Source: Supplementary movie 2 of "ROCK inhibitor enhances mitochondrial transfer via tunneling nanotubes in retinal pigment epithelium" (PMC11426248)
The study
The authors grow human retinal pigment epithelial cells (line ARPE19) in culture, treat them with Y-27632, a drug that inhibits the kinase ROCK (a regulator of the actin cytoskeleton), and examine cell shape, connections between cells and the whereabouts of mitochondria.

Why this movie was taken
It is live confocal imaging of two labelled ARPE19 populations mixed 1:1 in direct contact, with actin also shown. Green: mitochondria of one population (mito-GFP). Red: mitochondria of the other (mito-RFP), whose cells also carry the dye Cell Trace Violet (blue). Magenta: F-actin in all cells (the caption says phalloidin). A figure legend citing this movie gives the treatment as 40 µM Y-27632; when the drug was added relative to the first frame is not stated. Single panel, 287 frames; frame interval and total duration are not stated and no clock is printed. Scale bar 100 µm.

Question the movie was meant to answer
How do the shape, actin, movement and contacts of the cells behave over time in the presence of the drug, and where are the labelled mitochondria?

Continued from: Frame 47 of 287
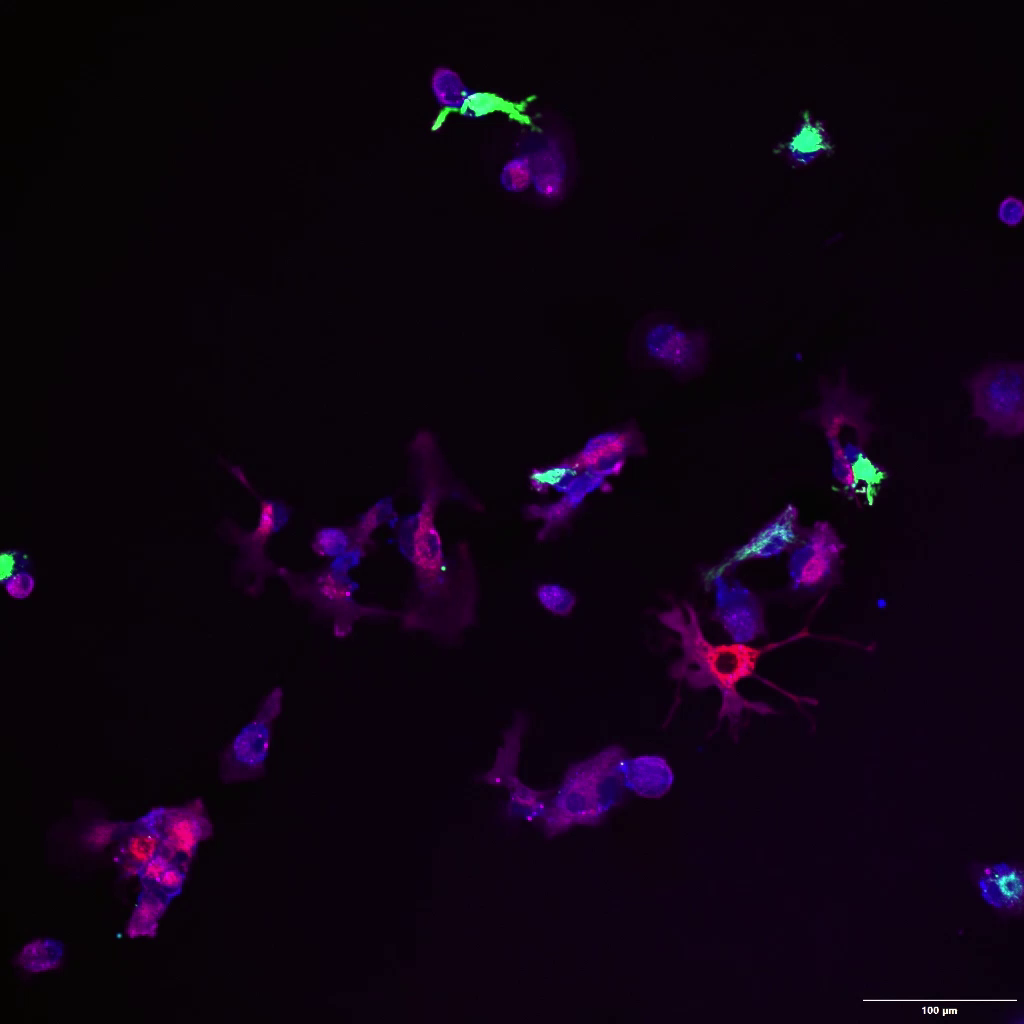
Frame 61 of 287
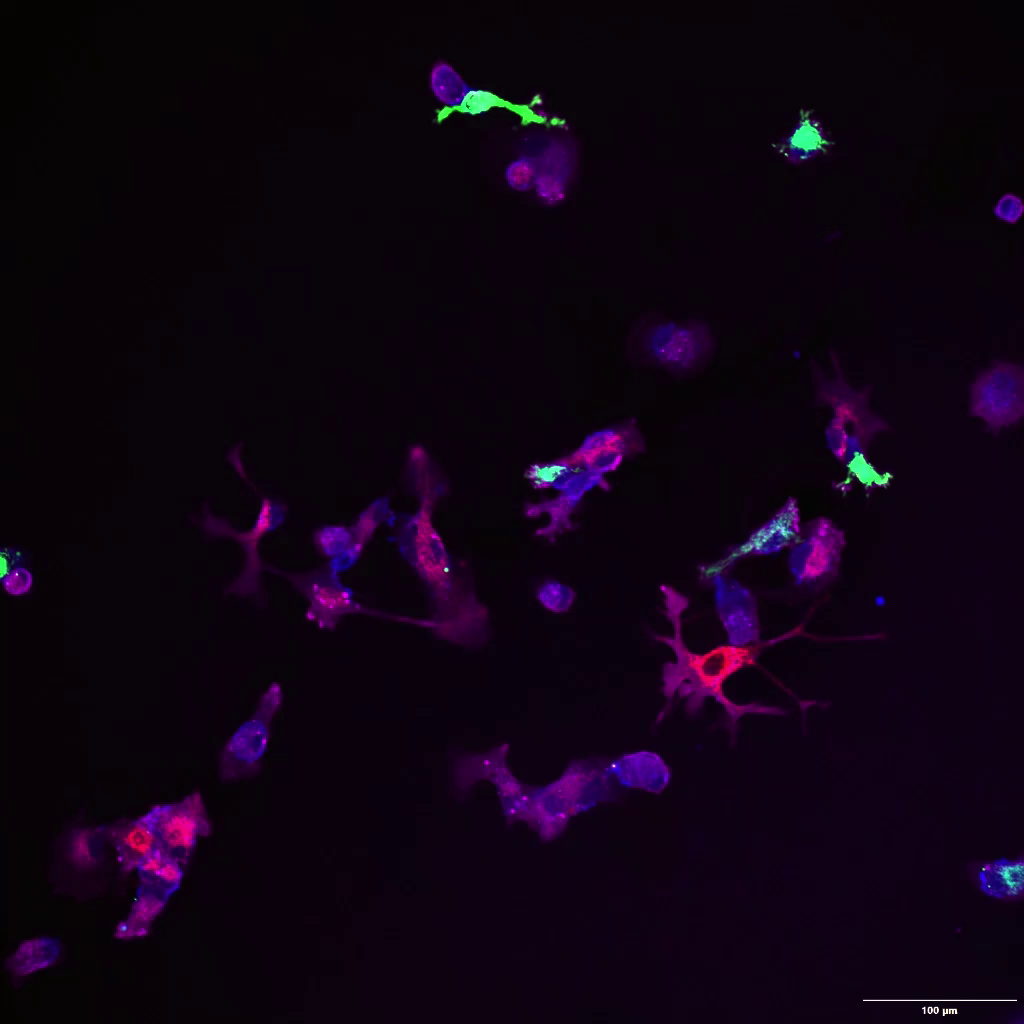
Arms can still collapse, so ROCK inhibition has not abolished retraction. The small cell beside the smooth doublet keeps its arm for most of the interval, the tip rounding into a paddle, then loses it quickly, leaving a short stub while a new sheet opens on another side. Probably the tip detached and membrane tension, residual myosin activity or actin disassembly pulled it in. This qualifies the earlier idea that arms simply stay out. The strong mito-RFP cell keeps most arms, trims one fan into a stalk with a knobbed tip, and shifts its body by under 10 µm. Its mitochondria now follow two arms outward, nearly 50 µm from the cell centre.

The strand near the star-shaped cell lengthens to about 50 µm and straightens as the attached sheet withdraws, supporting stretching of an existing contact. The long mito-GFP process extends one branch 15-20 µm along the edge of the mito-RFP trio.

Where another mito-GFP cell presses against its mito-RFP neighbour, mito-GFP specks gather at the contact as the two begin to part. At the end, one speck, 1-2 µm wide, lies within the neighbour's outline, about 16 µm from the donor's mitochondrial mass. This is a candidate transfer or engulfed fragment, but an overlapping thin process or surface debris would look the same.

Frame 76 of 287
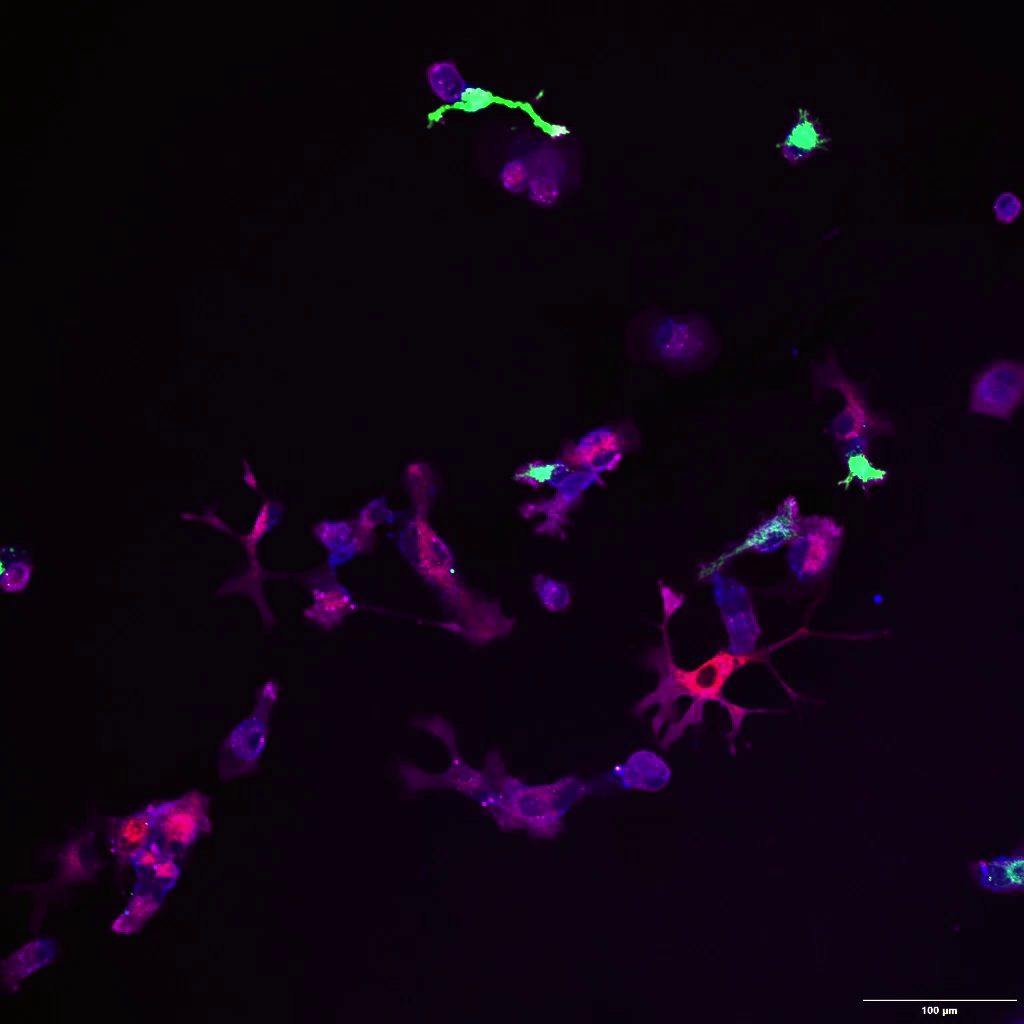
The cells continue the cycle of spreading and carving, and stretching now draws older contacts into thin links. The small cell beside the smooth doublet turns its new sheet into a fork: the sheet first broadens, then a notch withdraws between two arms, about 35 µm beyond its former edge. At the same time the doublet's flatter cell draws away from its rounded partner, leaving a neck about 20-25 µm long. The strand near the star-shaped cell thins and lengthens to roughly 65-70 µm as the sheet beyond it advances, again favouring stretched contact over new outgrowth. The strong mito-RFP cell splits its remaining fan into narrow stalks, while mito-RFP stays densest around the nucleus and reaches about 40 µm out along its arms.

The mito-GFP speck inside the mito-RFP neighbour stays with that cell as it pulls away, reaching about 18 µm from the nearest mito-GFP mass. Its steady travel with the neighbour makes a chance overlap less likely and carriage by the recipient more likely, but engulfed debris and a whole transferred mitochondrion cannot be told apart.

The long mito-GFP cell slims its process and withdraws a side branch. Another small mito-GFP piece lies apart from it, over the thin sheet of the mito-RFP trio, either shed or joined by a thread too fine to resolve. F-actin concentrates at the process tip, probably at a growing or adhesive edge.

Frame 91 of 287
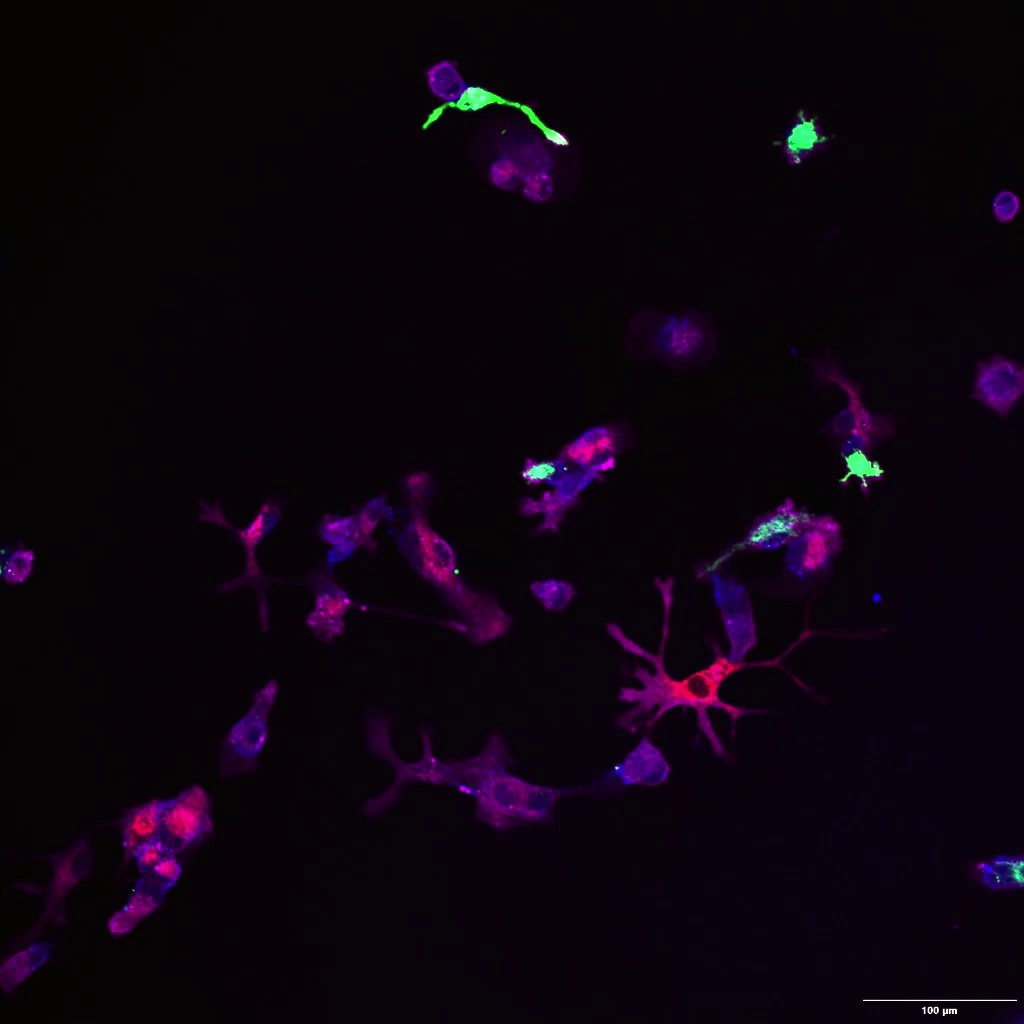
The strong mito-RFP cell is repolarising its protrusions while its body creeps less than 10 µm. On the side facing away from its cluster, one lobe grows steadily into a long arm, about 30 µm beyond its former edge, and the knobbed stalk thins to a small fork. The opposite thin arms hardly change. Local actin assembly probably powers the new arm while weak contraction spares the old ones. Mito-RFP extends about 50 µm along older arms, whereas the new arm advances largely without visible mitochondria, as if entry lags behind outgrowth.

The neck in the doublet lengthens to about 40 µm as the flatter cell and its small neighbour advance away, again stretching an existing contact. Late in the interval the rounded partner becomes angular and points toward an arm of the strong mito-RFP cell, but contact is unresolved. The star-shaped cell loses its knobbed arm, another retraction under the drug, while the thin strand nearby holds at about 70 µm.

The long mito-GFP process smooths and reaches about 95 µm tip to tip. Its last side twig disappears, while the separate piece over the trio's sheet remains. The speck in the other mito-RFP cell persists, still 16-19 µm from the mito-GFP cell: a candidate transfer whose origin in that cell was not caught.

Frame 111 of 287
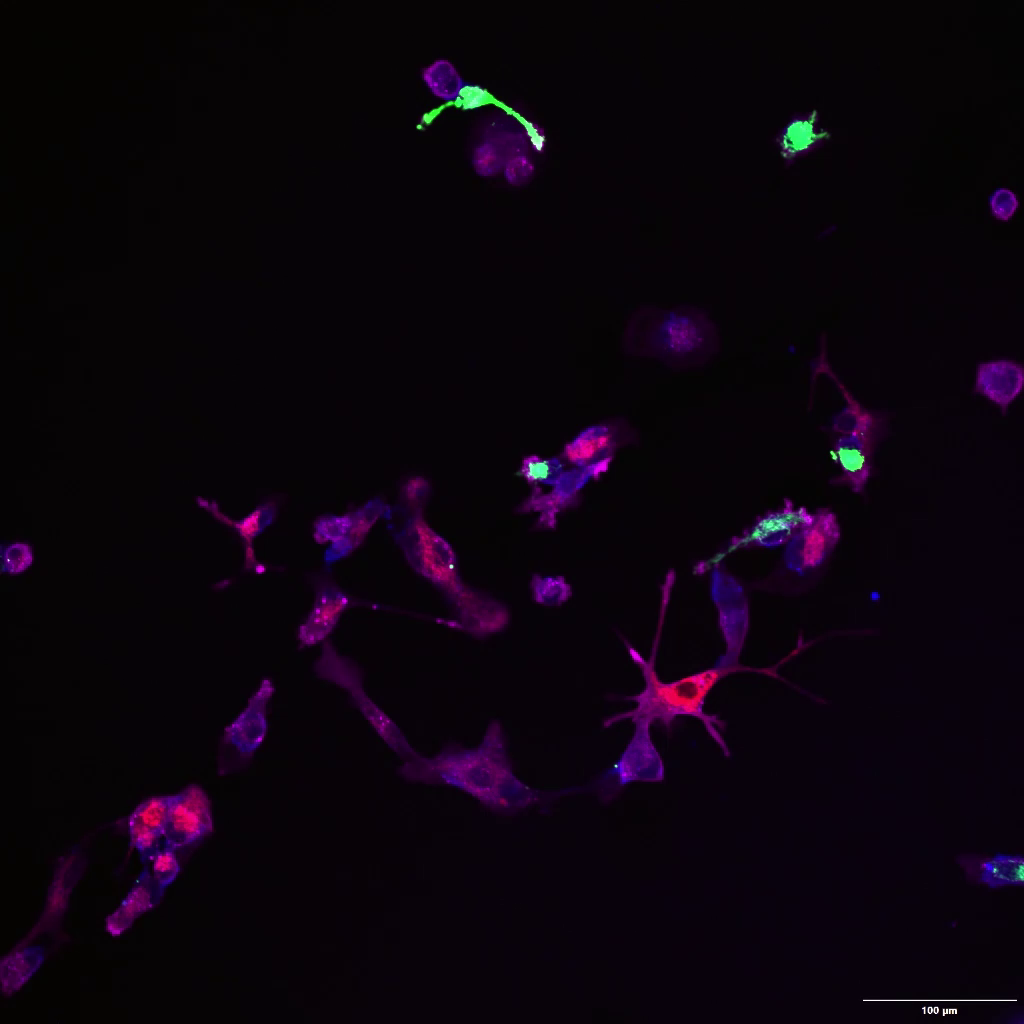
Neighbouring cells now make apparent contacts while surplus arms are withdrawn. The small cell beside the smooth doublet resolves its fork: one arm is pulled in early, then the other lengthens and narrows steadily, with bright puncta shifting into it. Its tip reaches roughly 85-90 µm from the flat cell it adjoins and nearly meets the cell at one end of the persistent thin strand. Here active outgrowth, probably actin-driven, rather than stretching of an old contact, narrows the gap.

The doublet's rounded partner tapers onto the strong mito-RFP cell, and their margins now appear to touch. Both carry mito-RFP, so any exchange here would be invisible. The strong cell loses several stalks, and its newest arm thins to a fine fibre as an F-actin-rich swelling moves bodyward, probably contracting cytoplasm. Its mito-RFP reaches about 60 µm along a long arm, fading before the tip.

The star-shaped cell also shortens an arm to a beaded stub, and a spiky mito-GFP cell rounds up. Retraction clearly continues despite the drug. The long mito-GFP cell starts to shorten, from about 95 to 85 µm. The mito-GFP speck persists in the mito-RFP cell while that cell and the mito-GFP cell draw together again, so their gap narrows to about 11 µm. One cell also crawls out of the large mito-RFP cluster, trailing a tail.

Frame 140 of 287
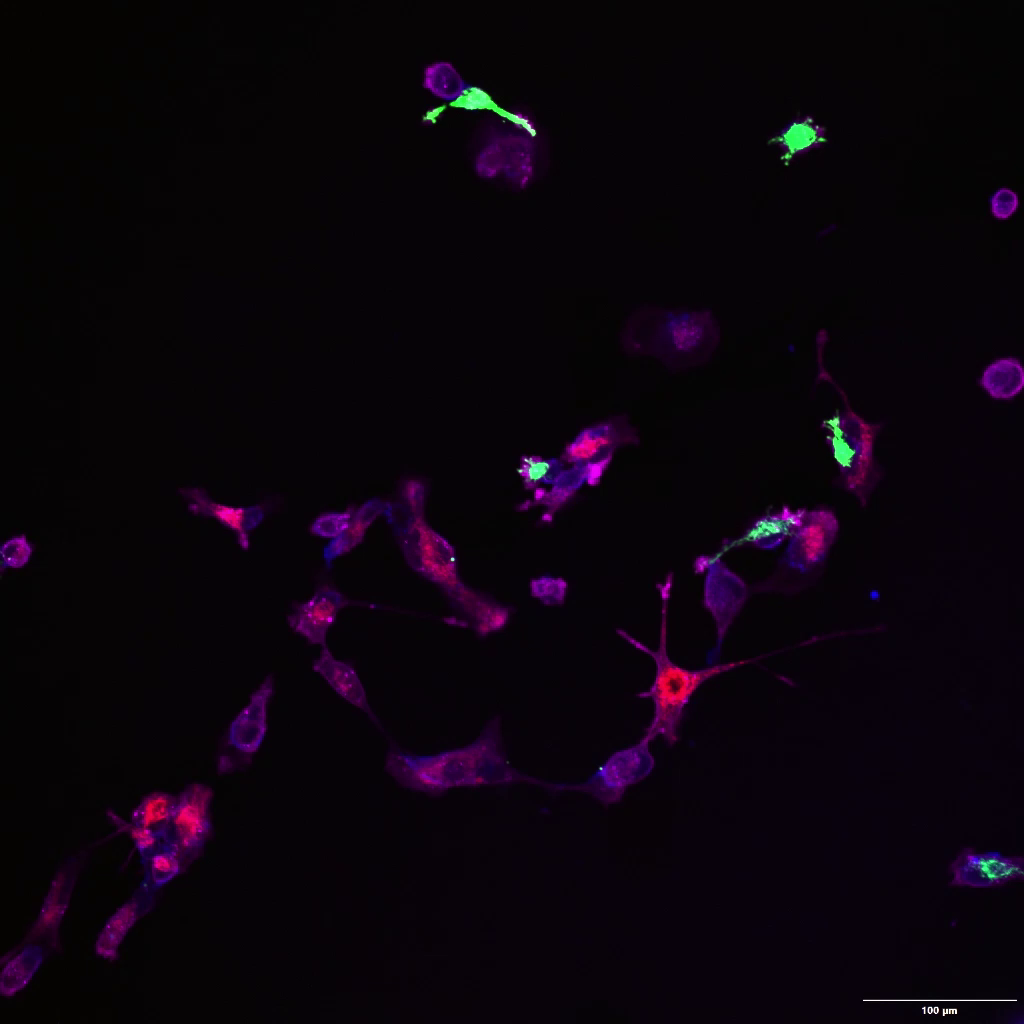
The cells now join into a loose chain by moving bodies as well as arms. The small cell beside the doublet's flatter cell draws its bulk up its long arm, becoming a spindle about 40 µm farther along and leaving a thin tail. Its front now appears to meet the cell at the end of the persistent strand. Adhesion at the leading tip plus weak rear contraction would explain this slow tail retraction.

The strong mito-RFP cell simplifies into a star. It first loses the arms beside the doublet's rounded partner, then the partner draws away, stretching their contact into a short neck. Its long arm straightens while a side branch withdraws. Mito-RFP gathers as a ring around the nucleus but still runs about 50 µm along the arms, with puncta farther out. The chain consists of mito-RFP cells, so exchange along it could not be recognised.

One compact mito-GFP cell elongates along its mito-RFP-positive neighbour, the cell that holds the mito-GFP speck. As the two slide together, the speck comes within about 4-5 µm of the mito-GFP mass, so its position inside the recipient becomes harder to judge. The long mito-GFP cell keeps shortening, to about 70 µm.

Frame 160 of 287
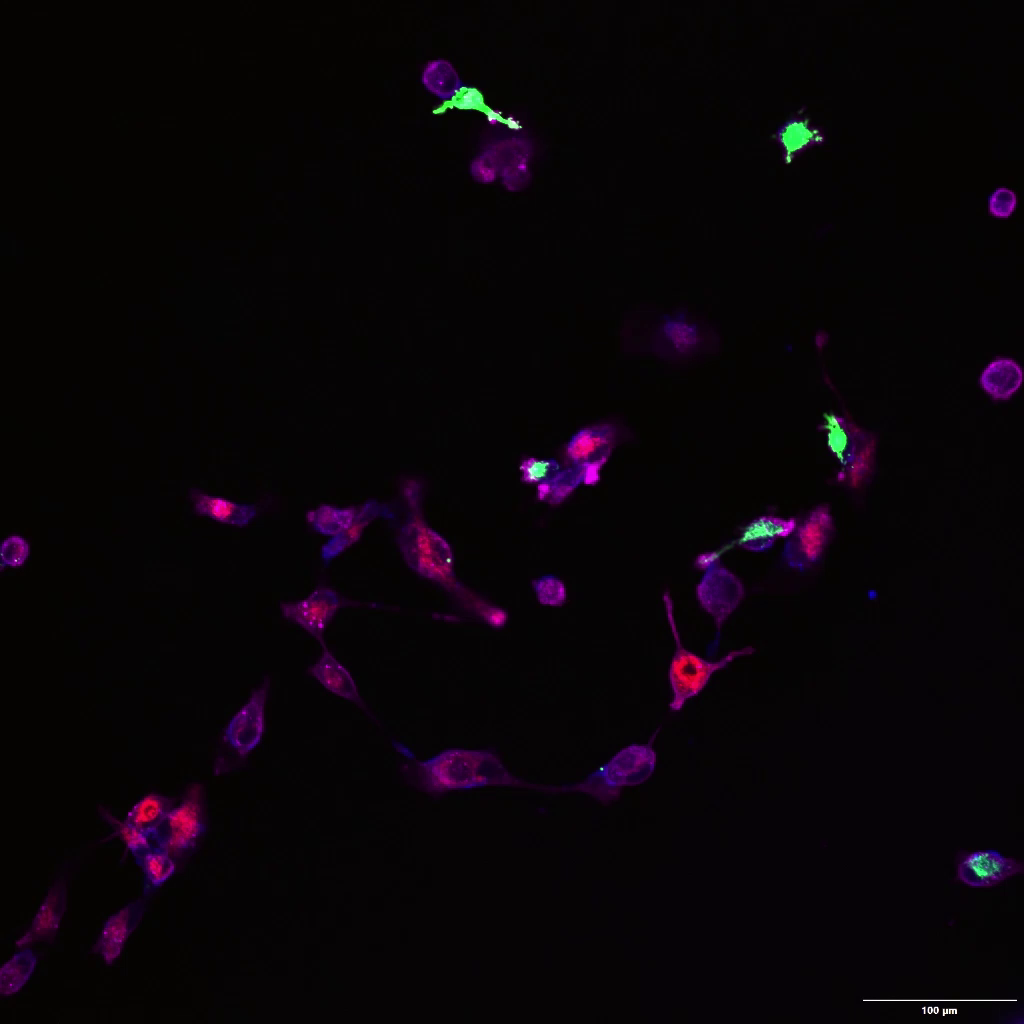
The cells shift toward withdrawing their protrusions. The strong mito-RFP cell loses its side twig early, its long arm holds until late and then shortens abruptly, from about 140 to 45 µm, and a second arm steadily disappears. Its mito-RFP retreats with them, from about 50 µm to about 25 µm from the cell centre, ending as a ring around the nucleus, so mitochondria that had entered the arms return with the cytoplasm. Its body draws away from the doublet's rounded partner, and their neck thins to a faint thread about 25-30 µm long. Probably the arm's tip adhesions failed and stored tension pulled it in.

The doublet's flatter cell narrows to a spindle, a three-pointed mito-RFP cell loses its arms, and the long mito-GFP cell shortens from about 70 to 59 µm tip to tip. Such widespread withdrawal could reflect residual or recovering contractility, weaker adhesion or imaging stress, and it weakens the earlier idea that low contraction spares arms. Overall dimming in the last frames may exaggerate the loss of thin sheets. The mito-GFP speck still overlies the edge of the mito-RFP cell, close to the mito-GFP cell; no new crossing is visible.

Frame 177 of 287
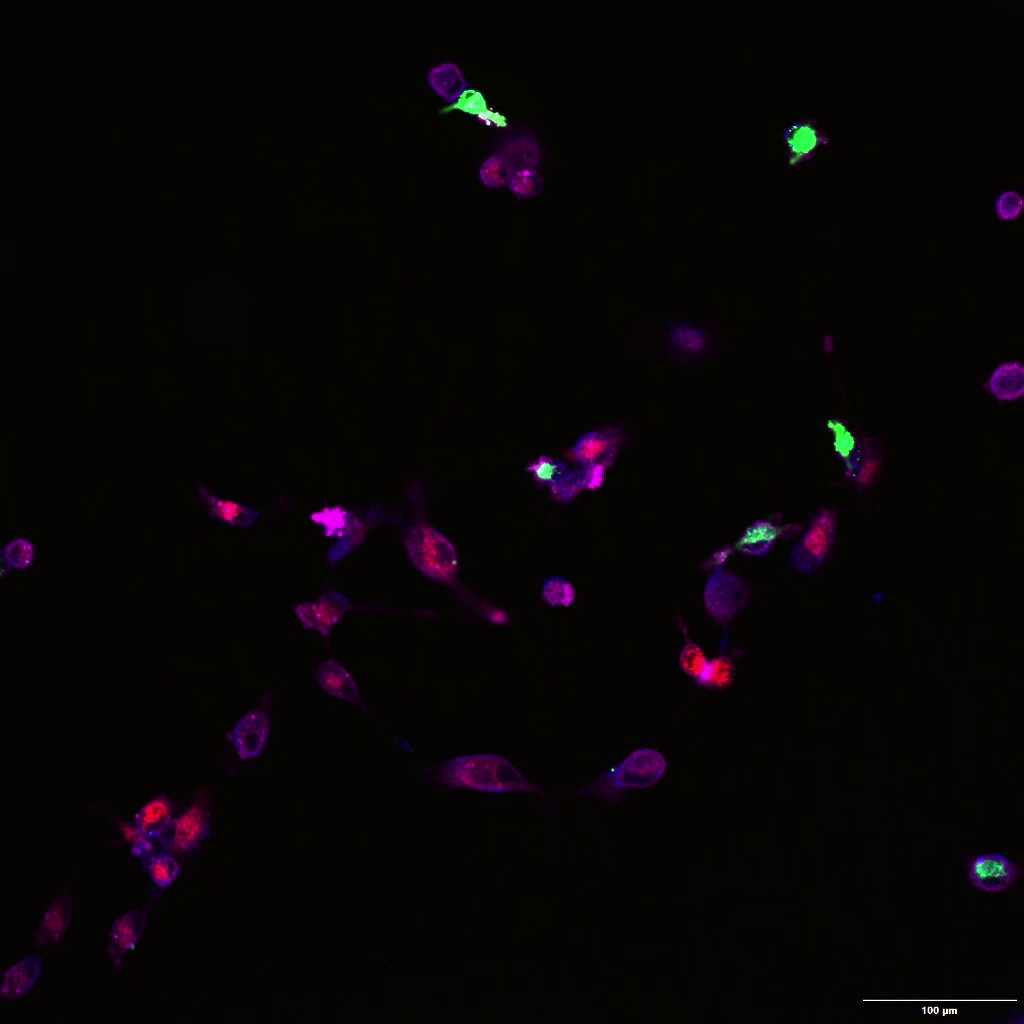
The strong mito-RFP cell is dividing. It first reels in most of its remaining arms and rounds to about 28 µm. The dark centre of its mitochondrial ring then fills in, and within about three frames the body pinches into two mito-RFP lobes with intense F-actin between them, as expected of a cytokinetic furrow. With no DNA label, chromosome segregation cannot be checked. The previous arm collapse was therefore probably the start of mitotic rounding. One thin arm survives rounding, shortening to about 20 µm. Furrowing shows that enough actomyosin force remains; in other cells, ROCK inhibition slows the furrow without always blocking it. Both lobes receive mito-RFP, which is inheritance rather than transfer. The thread to the doublet's former rounded partner shrinks to a barely visible trace, and the partner withdraws the spike that held it.

Elsewhere, a cell of a small cluster that has stayed round since the start floods with F-actin signal within a few frames and turns knobbly, probably dying; a leaky membrane admitting more probe would look the same. The long mito-GFP cell withdraws its tip from the mito-RFP trio, shortening to about 44 µm. The mito-GFP speck now lies at the border between the mito-RFP cell and the mito-GFP cell, so which of them holds it is unresolved.

